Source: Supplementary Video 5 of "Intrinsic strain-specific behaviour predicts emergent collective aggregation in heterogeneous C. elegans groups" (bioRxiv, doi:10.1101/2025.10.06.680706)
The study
The authors place about 40 day-1 adult C. elegans on a round patch of E. coli OP50 food about 1 cm across, either all of one strain or 20 + 20 of two strains, track them, and compare movement and spatial arrangement between single-strain and mixed groups.

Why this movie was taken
It is the sample mixed-group experiment of the MIX-2 set (label in frame: "Speed 10x, MIX-2 (npr-1 + CB4856)"). It combines about 20 npr-1 worms (laboratory strain) with about 20 CB4856 worms (genetically distant wild isolate). Fluorescent pharyngeal muscle markers label the head region only: red for CB4856 (orange-red here) and green for npr-1 (apparently the cyan-blue here; the methods call the tracked channels red and blue). Bodies are unlabelled. Single panel, colour camera, 20x magnification, 19 ± 1 °C. Experiments were recorded at 10 fps for 45 min; playback is labelled 10x. No clock or scale bar is visible; an adult is about 1 mm long.

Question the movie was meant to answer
When the two strains share a food patch, how do individuals move and where are they relative to worms of their own and the other strain over time?

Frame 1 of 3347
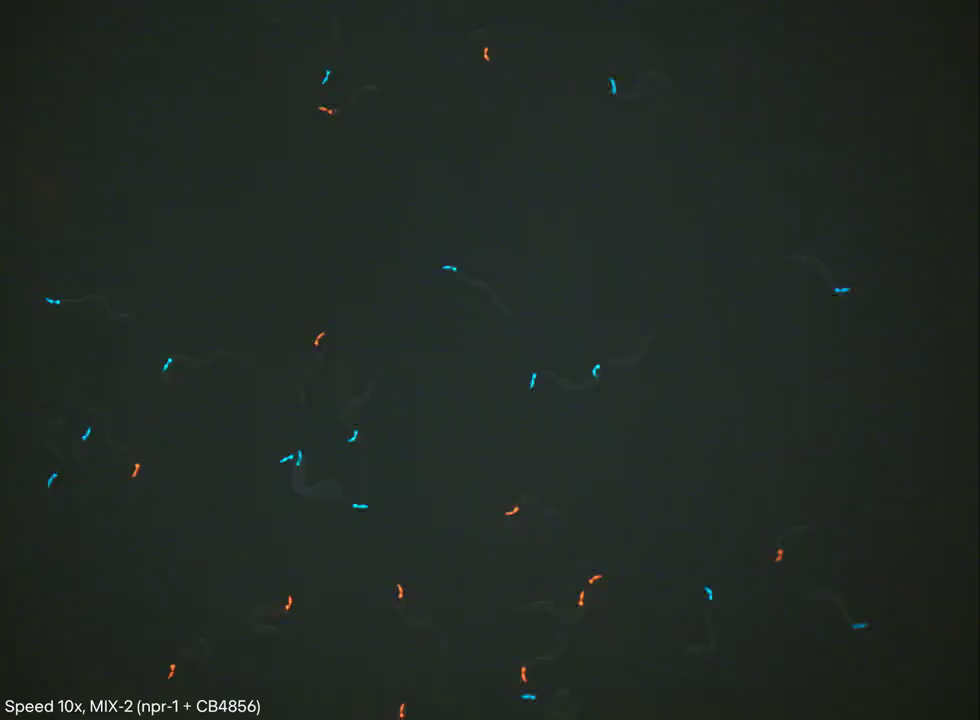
Two strains of *C. elegans* that both tend to be social share one lawn of bacteria. Each worm crawls by sending waves of body bending from head to tail, while its pharynx, the muscular pump in the head, takes in food. In other work, the NPR-1 neuropeptide receptor damps the RMG hub neurons, which gather input from oxygen-sensing URX and other sensory neurons. Worms lacking NPR-1 function therefore stay fast on food, avoid high oxygen and clump, often at the thick lawn edge. CB4856 carries the natural low-activity NPR-1 variant and also aggregates, but it differs from the laboratory strain at many other loci, including glb-5 and exp-1 (PMC3527333). The experiment asks whether the strains behave as one group or whether speed, oxygen preference or contact cues sort them.

The group is now dispersed. I can make out about 17 npr-1 and 13 CB4856 pharynxes, so some of the roughly 40 worms are probably outside the view or hidden. A head's nearest neighbour is typically just under a body length away, and the faint sinuous bodies behind the heads suggest crawling postures. Two npr-1 heads touch, as nearly do two CB4856 heads, but no large cluster exists. CB4856 heads are commoner in the lower half, though one frame cannot show preference rather than chance placement.

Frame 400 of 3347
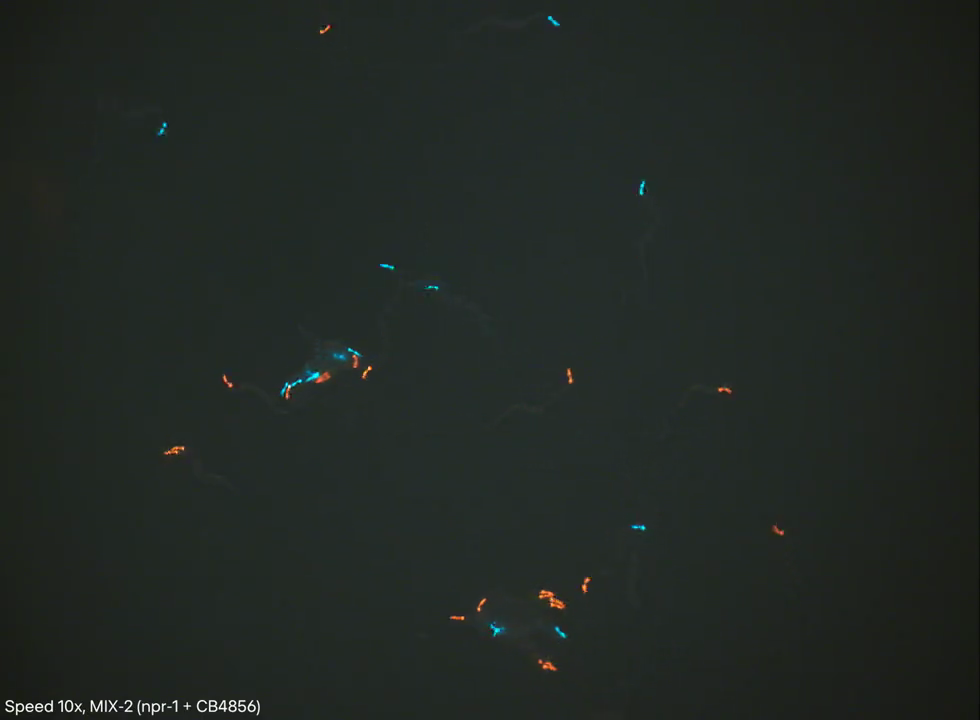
The worms have gone from dispersed crawling to clumping, in roughly five minutes if the movie spans the full 45. Free npr-1 worms cross the lawn about twice as fast as free CB4856, roughly 0.18 against 0.08 mm/s if a body is 1 mm, although both are leaving for crowds. Two groups arise separately and hold their places while their members change. One, left of centre, starts mostly from npr-1 worms and then gains CB4856, so about four or five heads of each strain now crowd together over a haze of overlapping bodies, some of them blurred as if buried. The lower group was mainly CB4856 from early on and still is, with about seven heads to two or three npr-1. A loose CB4856 gathering at the lower left formed and broke up, so contact alone does not hold worms.

In other work, npr-1 worms reverse on leaving a cluster, slow among neighbours and move towards them; how far a clump lowers its own oxygen is disputed, but even a shallow gradient could help hold worms (PMC6522220). Both strains join both groups, so neither excludes the other. The skewed membership could be strain preference or simply who was nearby when each group began.

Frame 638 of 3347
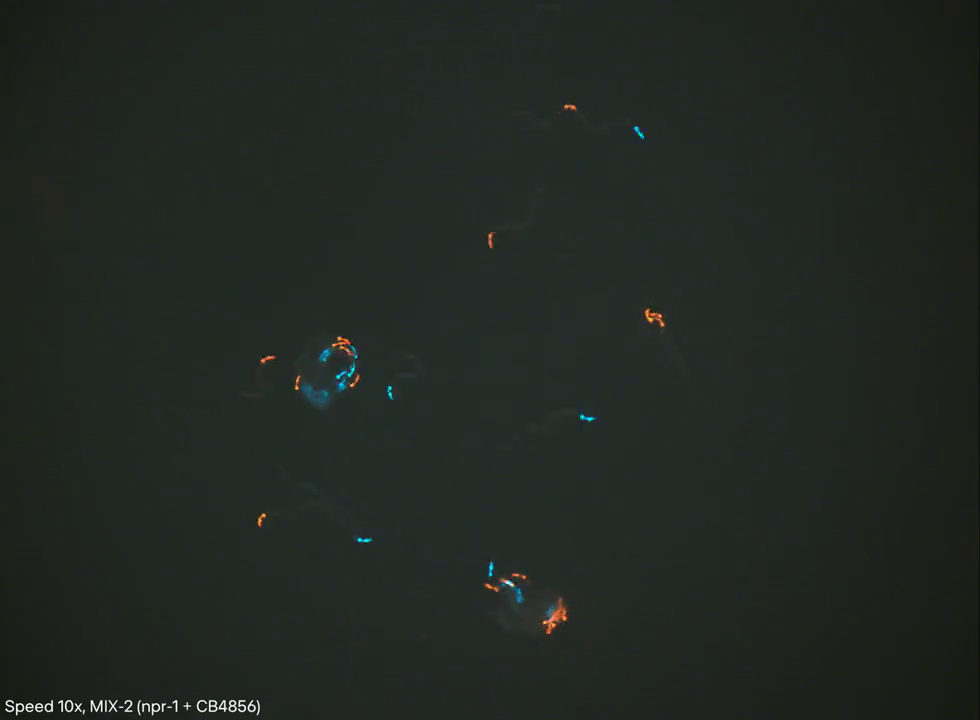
Both clusters have become self-sustaining mixed groups: over roughly three minutes, each has stayed close to its original site and tightened. The left-of-centre cluster has changed from a stretched patch to a rounder knot less than a body length across, so its worms must be bent and overlapping. Heads of both strains curve around it, while blurred npr-1 signal suggests pharynxes buried under or among other bodies. In the lower cluster, CB4856 still predominates, and heads collect at opposite ends of a body haze, as if worms lie side by side facing both ways.

About ten worms of both strains still roam outside. A loose npr-1 trio in the upper left dispersed, and CB4856 and npr-1 heads met in passing without starting a cluster. Retention therefore probably depends on crowd size, through contact plus oxygen depletion, more than on strain recognition. The persistent CB4856 majority below leaves weak sorting possible, but inherited founder membership remains an alternative.

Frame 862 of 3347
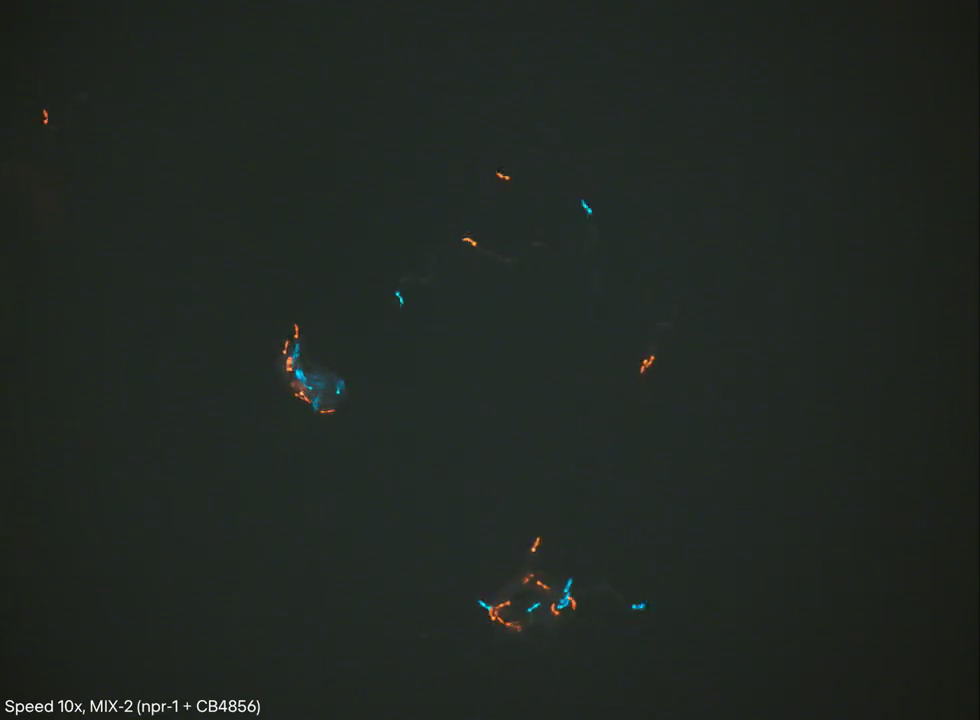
Both mixed clusters hold their sites for roughly three more minutes while their worms keep rearranging, so these are active groups rather than resting piles. The left-of-centre knot opens from a ring into a crescent. Several sharp CB4856 heads repeatedly line its outer rim, with much blurrier npr-1 signal inside. That hints at strain-dependent positioning within a shared cluster, although later arrivals could simply be left on the outside, and head markers do not show where the bodies lie.

The lower cluster loosens as its heads leave the two packed ends and spread around the body haze. Several npr-1 worms approach it, and about four heads now lie in or against it, weakening the case for strain-based separation. Probably the worms keep probing the crowd's edge and turning back, as known for npr-1 mutants.

Fewer worms roam, about seven or eight. An npr-1 and a CB4856 head overlap on the right and then part, again showing that pairwise contact alone does not retain worms.

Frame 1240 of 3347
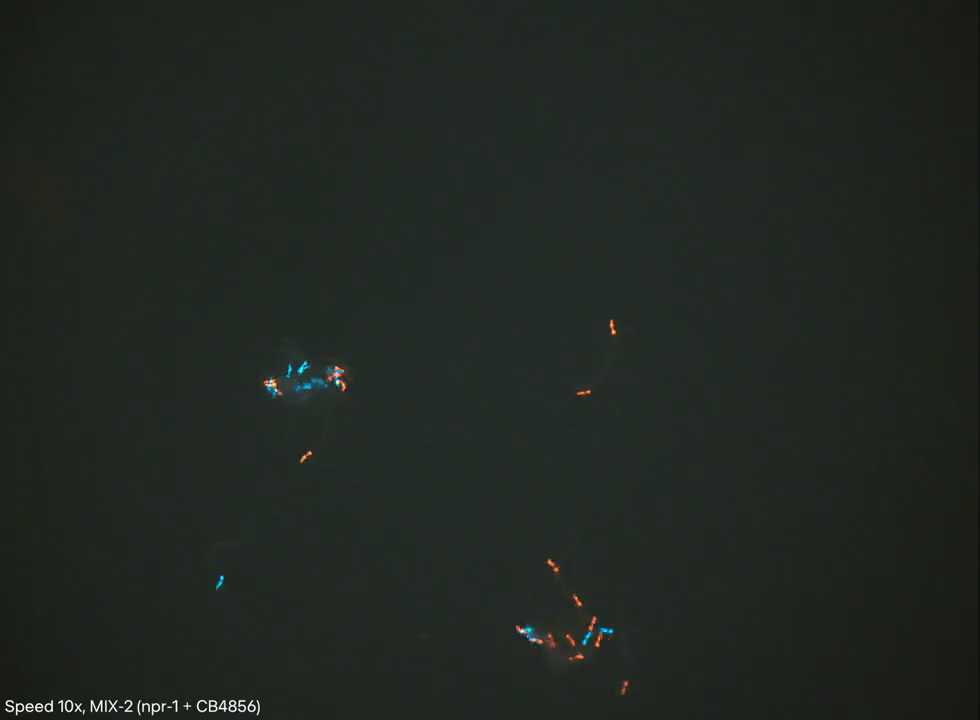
Both crowds remain strain-mixed for roughly five more minutes, and worms inside them keep changing places. The left-of-centre cluster goes from crescent to ring, opens into a three-armed patch, then draws out into a band with CB4856 heads packed at both ends and npr-1 heads mostly between them. In between, npr-1 heads lined part of its rim, and in the lower cluster npr-1 heads briefly curved around CB4856 heads. My earlier hint of CB4856 outside and npr-1 inside therefore looks transient, not a fixed layering.

The roaming worms are more often CB4856: up to about six gather loosely on the right with only one or two npr-1, then scatter. CB4856 worms may leave crowds more readily, perhaps through oxygen-sensing differences such as its glb-5 allele, but unseen worms could bias this count. The lower cluster ends looser, with CB4856 heads strung out above it, arriving or leaving. Retention still appears to be a balance of exits and returns.

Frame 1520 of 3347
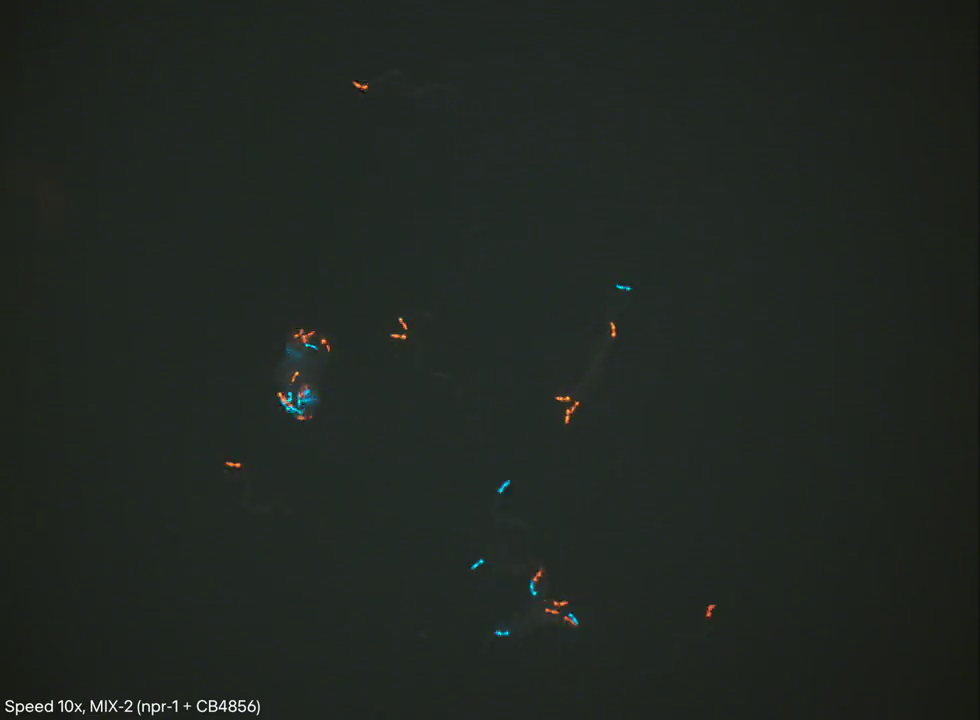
The lower cluster is thinning while the left-of-centre one holds, so retention in a crowd can weaken. Over nearly four minutes the lower group first repacks, mixing roughly a dozen heads of both strains, then late on falls to about six. Worms of both strains leave it. Several CB4856 crawl off, some in file above it and one to the right, and CB4856 heads fall from about eight to four, while two or three npr-1 worms lie outside with heads pointing away or apart. Departure is thus not special to one strain here. Fewer worms probably consume less oxygen, making further exits likelier, though local grazing of the food could also drive them off.

The left cluster goes from band to ring to arc to two lobes, its strains still intermixed. Away from both groups, CB4856 still make up most of the roamers.

On the right, three to five CB4856 worms keep returning to one site with almost no npr-1. Faint bodies run between separated heads, so these worms probably lie alongside each other facing opposite ways; calling that gathering merely loose understated their contact. This is the better hint of same-strain association, but shared attraction to that spot is possible.

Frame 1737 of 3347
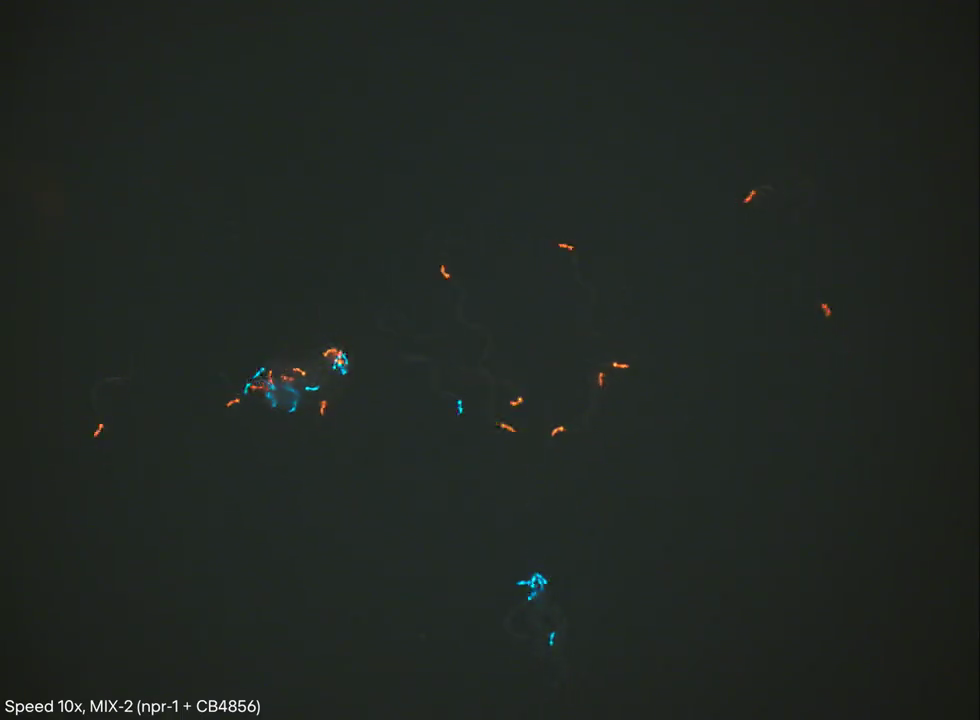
The lower group changes composition as it shrinks. Over about three minutes its CB4856 worms drop from about four to none, leaving six or so npr-1 worms spread loosely. Four or five npr-1 heads then pack into a small knot, with another just below. This group began mainly CB4856, so inherited founder membership cannot explain who is there now.

About ten CB4856 worms now move outside the crowds against one npr-1, several of them near the earlier right-hand site but spread apart. That strengthens the idea that CB4856 leaves small groups more readily, perhaps through different oxygen responses or a weaker tendency to turn back. Chance departures from one small group remain possible.

The left cluster stays mixed as it goes from two lobes to a ring to a band. Blurred CB4856 signal inside the ring, with npr-1 heads on its rim, again argues against fixed layering. A larger crowd may hold both strains where a small one does not.

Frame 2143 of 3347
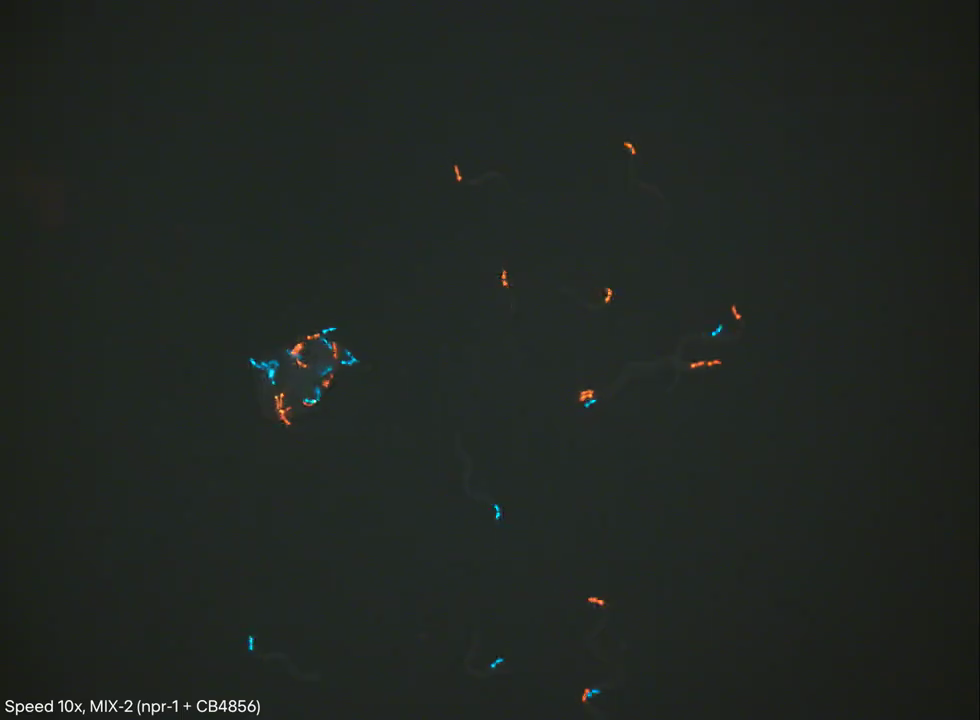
The lower group fails gradually, so losing CB4856 did not leave a stable core. Its npr-1 knot loosens within a minute, but three to five npr-1 worms keep re-packing a little below the old site for about three more minutes, with bodies pressed together and heads in a knot, a row or a ring. The small group drifts to the lower edge of the view, a couple of CB4856 worms touch it there, and then it scatters. A handful of npr-1 worms can thus hold briefly without CB4856, which fits stronger npr-1 cohesion, but probably lowers oxygen too little, or offers too little contact, to turn leavers back for long.

The left-of-centre crowd persists for these five or so minutes. Several npr-1 worms crawl near it, and it draws out with CB4856 heads mostly at one end and npr-1 at the other, then reopens into a ring carrying both strains, so that sorting is transient.

On the right, CB4856 worms again gather alone, two heads side by side, but npr-1 heads then join them, making same-strain attraction less likely. CB4856 still outnumber npr-1 among roamers, roughly nine or ten to six, a narrower gap than before.

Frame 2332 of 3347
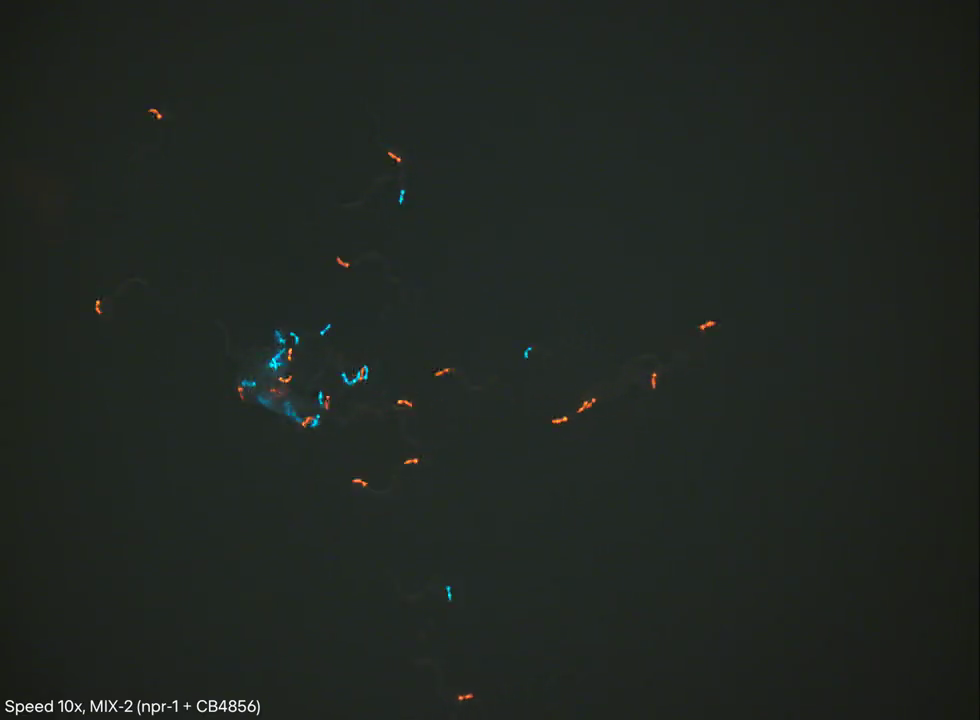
The mixed crowd is drawing in npr-1 worms faster than it loses them, while CB4856 increasingly roams. Over about two and a half minutes, several npr-1 worms string out beside the left-of-centre cluster, and most have probably merged into it by the time it tightens. It then widens through a ring and a crescent into a looser patch whose heads are mostly npr-1, some blurred under other bodies, with perhaps six or seven CB4856 among them.

Outside, about thirteen CB4856 heads now face only three npr-1, down from six. That reverses the narrowing I noted last time and strengthens the case that CB4856 is held less firmly by crowds. In CB4856, a different oxygen response or a weaker turn-back on leaving could explain this. The strains still share the cluster, so this is unequal retention rather than exclusion.

On the right, about five CB4856 worms stay together for most of two minutes, lying alongside one another with heads packed at both ends of the shared body haze, while one npr-1 head stays near or moves among them. CB4856 can therefore hold a small group for minutes, which weakens my doubt about same-strain association. A sixth or seventh head arrives late, then the group spreads, so it does not grow into a crowd. Several CB4856 worms now crawl between it and the cluster, but I cannot tell whether they are arriving or leaving.

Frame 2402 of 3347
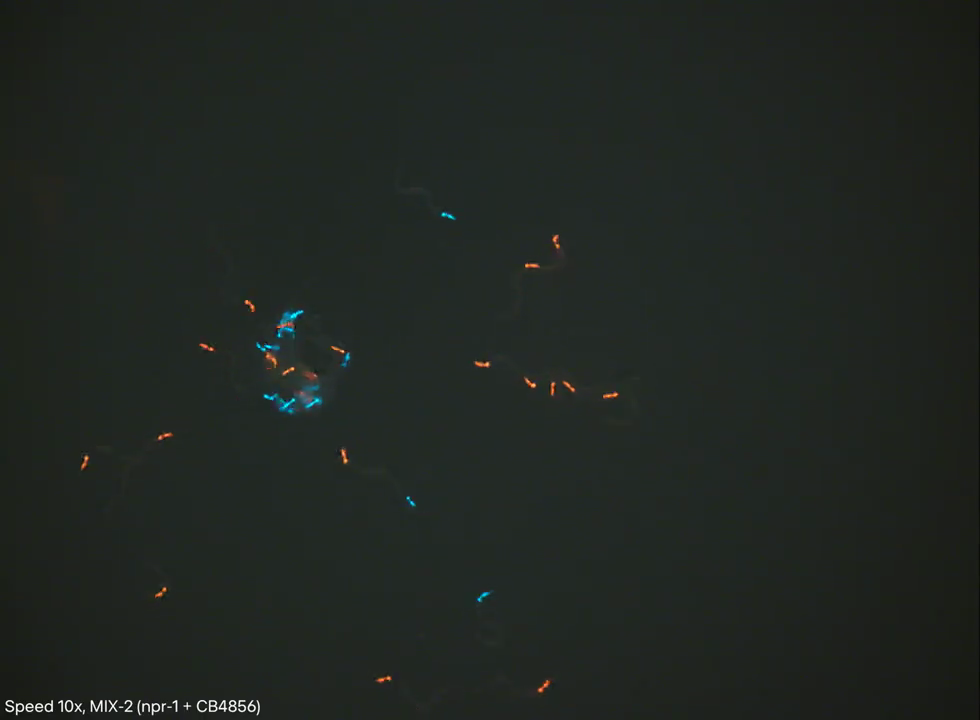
The strains' unequal association continues over about a minute: the crowd keeps most npr-1 worms, while CB4856 worms rejoin one another outside it. On the right, CB4856 heads line up in a chain of about six, close into a tighter group, then spread into a row of five with two more nearby. One npr-1 worm passes the end of that chain without joining, meets a CB4856 head farther down and separates. My doubt about same-strain attraction now looks too strong, although shared attraction to this spot, or simply having so many free CB4856 worms, could also produce the gathering.

The left cluster tightens from a loose patch into a ring with both strains still inside. An npr-1 head projects well beyond its rim, then none remains there, consistent with turning back, whereas two CB4856 heads at the rim end up just outside. About fifteen CB4856 against three npr-1 are now outside, so weaker retention of CB4856 remains the best-supported reading.

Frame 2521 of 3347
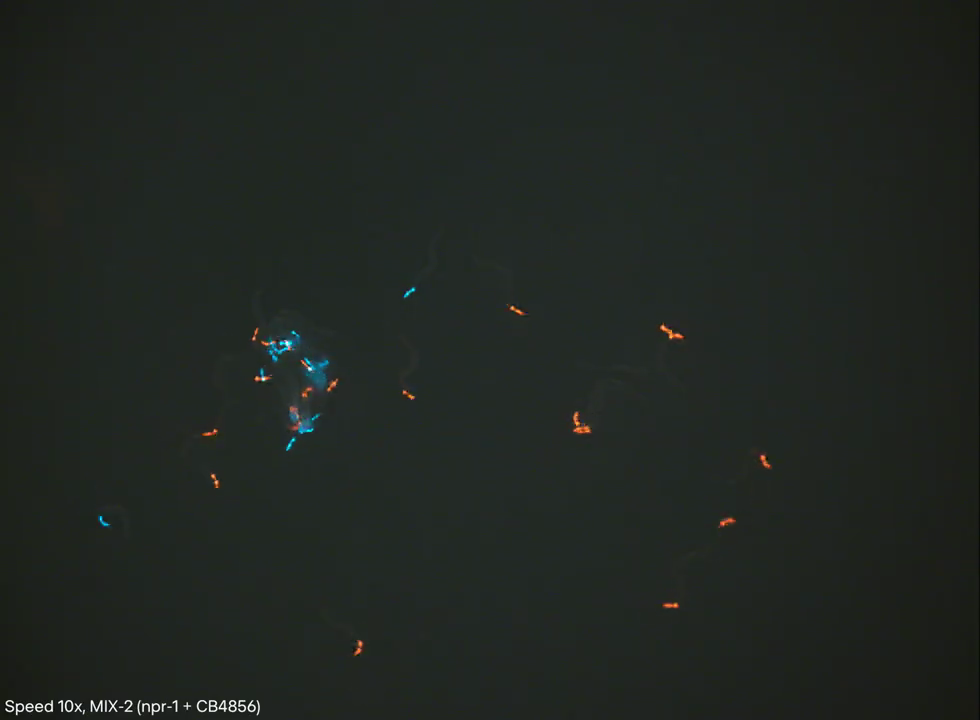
CB4856 worms hold one another in a small group of their own while the mixed crowd keeps recruiting both strains. Over about a minute and a half, the row on the right contracts into a knot of two to four heads, which stays near the same site without growing and without any npr-1 worm. Such a small group probably depletes little oxygen, so contact, a shared cue or slower movement at a good food spot may hold it. With only two npr-1 worms outside by the end, however, their absence says little about strain preference.

The left crowd opens from a ring into a crescent, then a broken, bent band, still mixed. One npr-1 worm below it has probably joined, and CB4856 worms approach its upper left side and end at the rim. About twelve or thirteen CB4856 now roam, slightly fewer than before, so leaving is reversible. An npr-1 and a CB4856 head touch briefly above the crowd and part, again without founding a group.

